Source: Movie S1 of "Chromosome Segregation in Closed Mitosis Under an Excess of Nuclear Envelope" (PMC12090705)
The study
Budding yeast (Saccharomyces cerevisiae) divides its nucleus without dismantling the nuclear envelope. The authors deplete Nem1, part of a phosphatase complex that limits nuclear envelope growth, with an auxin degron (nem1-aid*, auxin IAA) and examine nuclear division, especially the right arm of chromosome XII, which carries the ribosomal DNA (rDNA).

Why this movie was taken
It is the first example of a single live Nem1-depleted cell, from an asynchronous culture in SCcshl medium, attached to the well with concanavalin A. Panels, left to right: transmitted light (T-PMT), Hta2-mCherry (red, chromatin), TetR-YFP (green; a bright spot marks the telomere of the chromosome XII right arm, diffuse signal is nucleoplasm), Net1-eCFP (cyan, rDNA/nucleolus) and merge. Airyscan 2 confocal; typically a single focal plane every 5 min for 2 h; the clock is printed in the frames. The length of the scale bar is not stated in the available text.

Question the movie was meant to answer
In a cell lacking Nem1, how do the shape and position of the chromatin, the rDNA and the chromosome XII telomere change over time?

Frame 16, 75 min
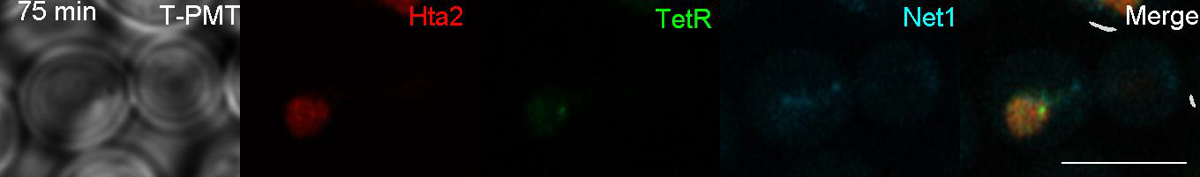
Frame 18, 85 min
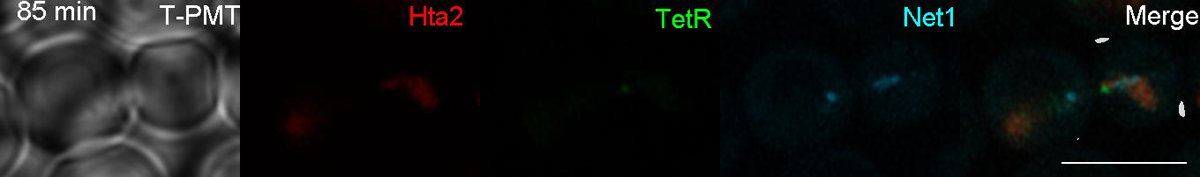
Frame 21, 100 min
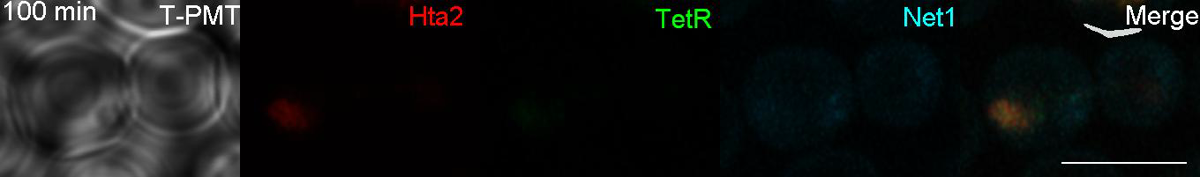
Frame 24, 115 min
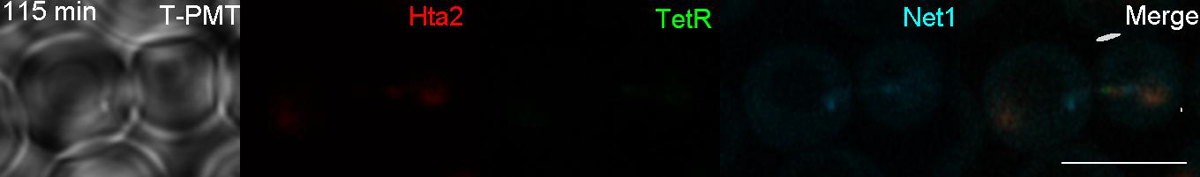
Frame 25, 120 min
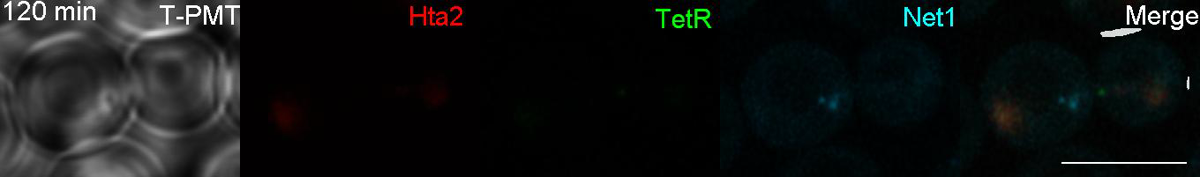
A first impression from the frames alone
The bud's chromosome XII right arm stays stretched toward the neck about 70 min after bulk separation, while the mother's telomere draws back. Seen: at 85 min bulk Hta2, a Net1 bar and a sharp TetR spot lie in that order toward the neck. A neck-side TetR spot or tip recurs at 105, 115 and 120 min, with a thin Hta2 strand and, at 115 min, a Net1 thread behind it. The mother's spot was at the tip of its taper at 65 min and against or close to bulk chromatin by 70-80 min. Known: segregated arms normally recoil once the spindle stops pulling. Inference: the bud regains the pre-anaphase order (bulk, rDNA, distal arm, telomere), so an extended arm may be a stable or re-formed state. Candidate causes are unequally inherited envelope, a bridge tether, or a vacuole shaping the bud nucleus. The asymmetry is less secure than the extension because the mother's telomere is not resolved after 80 min.

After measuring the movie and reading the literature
Bud chromosome arm lags toward the neck
In this dividing yeast cell lacking Nem1, the end of one copy of chromosome XII is repeatedly seen stretched toward the bud neck long after the rest of the DNA has separated, but the authors already describe this for this very cell, and across four filmed divisions the lagging copy is sometimes the bud's and sometimes the mother's.

Budding yeast separates its chromosomes inside an intact nuclear envelope, and the right arm of chromosome XII, carrying the rDNA, leaves last. Normally the arm then shortens and its telomere rejoins the daughter chromatin. The first reader saw the bud's arm still pointing at the neck long after separation, while the mother's telomere had drawn back.

What cannot be tested comes first. There is one focal plane, strong bleaching, and no Nem1-positive control movie, envelope marker or cut. Cause and continuity are therefore untested.

The bud extension is real at sampled times. At 85 min bulk Hta2, Net1 and TetR lie in order toward the neck. The spot clears the off-nucleus null in 7 of 12 frames from 65 to 120 min, 38-54 px from bulk. It fails in 5, and its strength follows bud Hta2 (Spearman 0.69, p = 0.014), as focus drift and fading would produce.

The mother half is weaker. Her telomere sits 17-24 px from bulk at 70-80 min and is then lost. She also shows a Net1 focus near the neck in 9 of 12 frames. Whether this is rDNA, a nucleolar fragment or autofluorescence is unknown, but it blocks the claim that only the bud keeps material there.

The extension appears in 4 of 4 divisions, with Movie S3 scored by eye. The lagging side varies: bud in Movie S1 and the lower cell of S3, mother in S2, where her spot stays 24-42 px from bulk for about 50 min, and both in the upper S3 cell. Chance asynchrony between sisters is enough, though four divisions cannot exclude a bias. In S3 lower the bud's protrusion shortens by 110-120 min, so extension there is prolonged rather than permanent.

The source paper reports this directly. The Fig. S4 legend says of this cell that the right-hand telomere lags for most of 50-85 min, with bleaching blocking later analysis. Figure 3 defines the one-sided state as type d, counts it, and tracks depleted cells in c and d up to 80 min, while undepleted cells end in e. Figs S3, S5 and S6 give counts, lengths, back-and-forth movement and vacuole shaping, and Fig. 6 proposes the slack-envelope model. Damage-induced regression is a known lookalike (PMC6598993).

What the movie adds is that the spot is still measurable at 105-120 min. I judge the observation partly confirmed, the prolonged extension supported, the bud-specific reading unsupported, and the finding already in the source paper.

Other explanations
1. Vacuole shaping: for, Movie S3 and Fig. 4A show lagging arms bent around or attached to vacuoles; against, no vacuole dye in S1, so untested here. About 40% as contributor, compatible with the main explanation.
2. Residual bridge or tether at the neck: for, weak TetR spans the neck region at 65-80 min, and a thin Hta2 bridge is reported in S2 to 95 min; against, no Hta2 continuity resolved in S1 after 85 min. About 20%.
3. Bud-specific inheritance of surplus envelope: for, the bud is the clearer lagging side in S1 and S3 lower (2 of 4); against, mother in S2, both in S3 upper, and no envelope marker. About 10%.
4. Focus and bleaching create the asymmetry: for, Spearman 0.69 between bud spot and bud Hta2 and opposite bud/mother brightness changes at 85 min; against, mother spot drawn back in three consecutive frames, 70-80 min. About 50% after 85 min, under 10% for 70-80 min.
5. Damage-induced regression of segregation: the authors leave it open, and PMC6598993 shows breaks can do this; against, no return of sister telomeres to one body seen; no damage marker. About 10%.

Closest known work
Nearest: PMC12090705 (source, opened), same cell and same lagging telomere to 85 min, plus population counts and a model. Left over: the spot is still measurable at 105-120 min.
PMC9375157 (opened by keyword): Nem1 depletion gives pre-anaphase rDNA bars with the cXIIr telomere next to vacuoles; differs in stage.
PMC6598993 (opened by keyword): breaks in telophase make separated sisters approach, asymmetrically, and cXIIr telomeres coalesce in about 7%; differs in trigger (phleomycin) and arrest.
PMC2222239 (opened by keyword): Esc1-induced envelope elaborations stay with the mother in about 95%; they exclude chromatin, opposite bias.
Machin et al. 2005 on spindle-independent recoil: known only as cited in the source paper, not opened.

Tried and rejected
Continuous bud extension: rejected as shown, 7 of 12 frames only. Bud-only bias: not supported as a rule, 2 of 4 divisions, and S2 is the mother. My first statement that no other movie supports a bud lag: rejected after viewing S3 lower at 60-90 min. In that cell the bud protrusion shortens by 110-120 min, so it is not permanent. Fixed-box mother Net1 search in S2 sometimes caught nuclear signal (rows with high Hta2); only near-zero rows were used. No new-G1 claim for S1, as no cell-cycle marker is present.

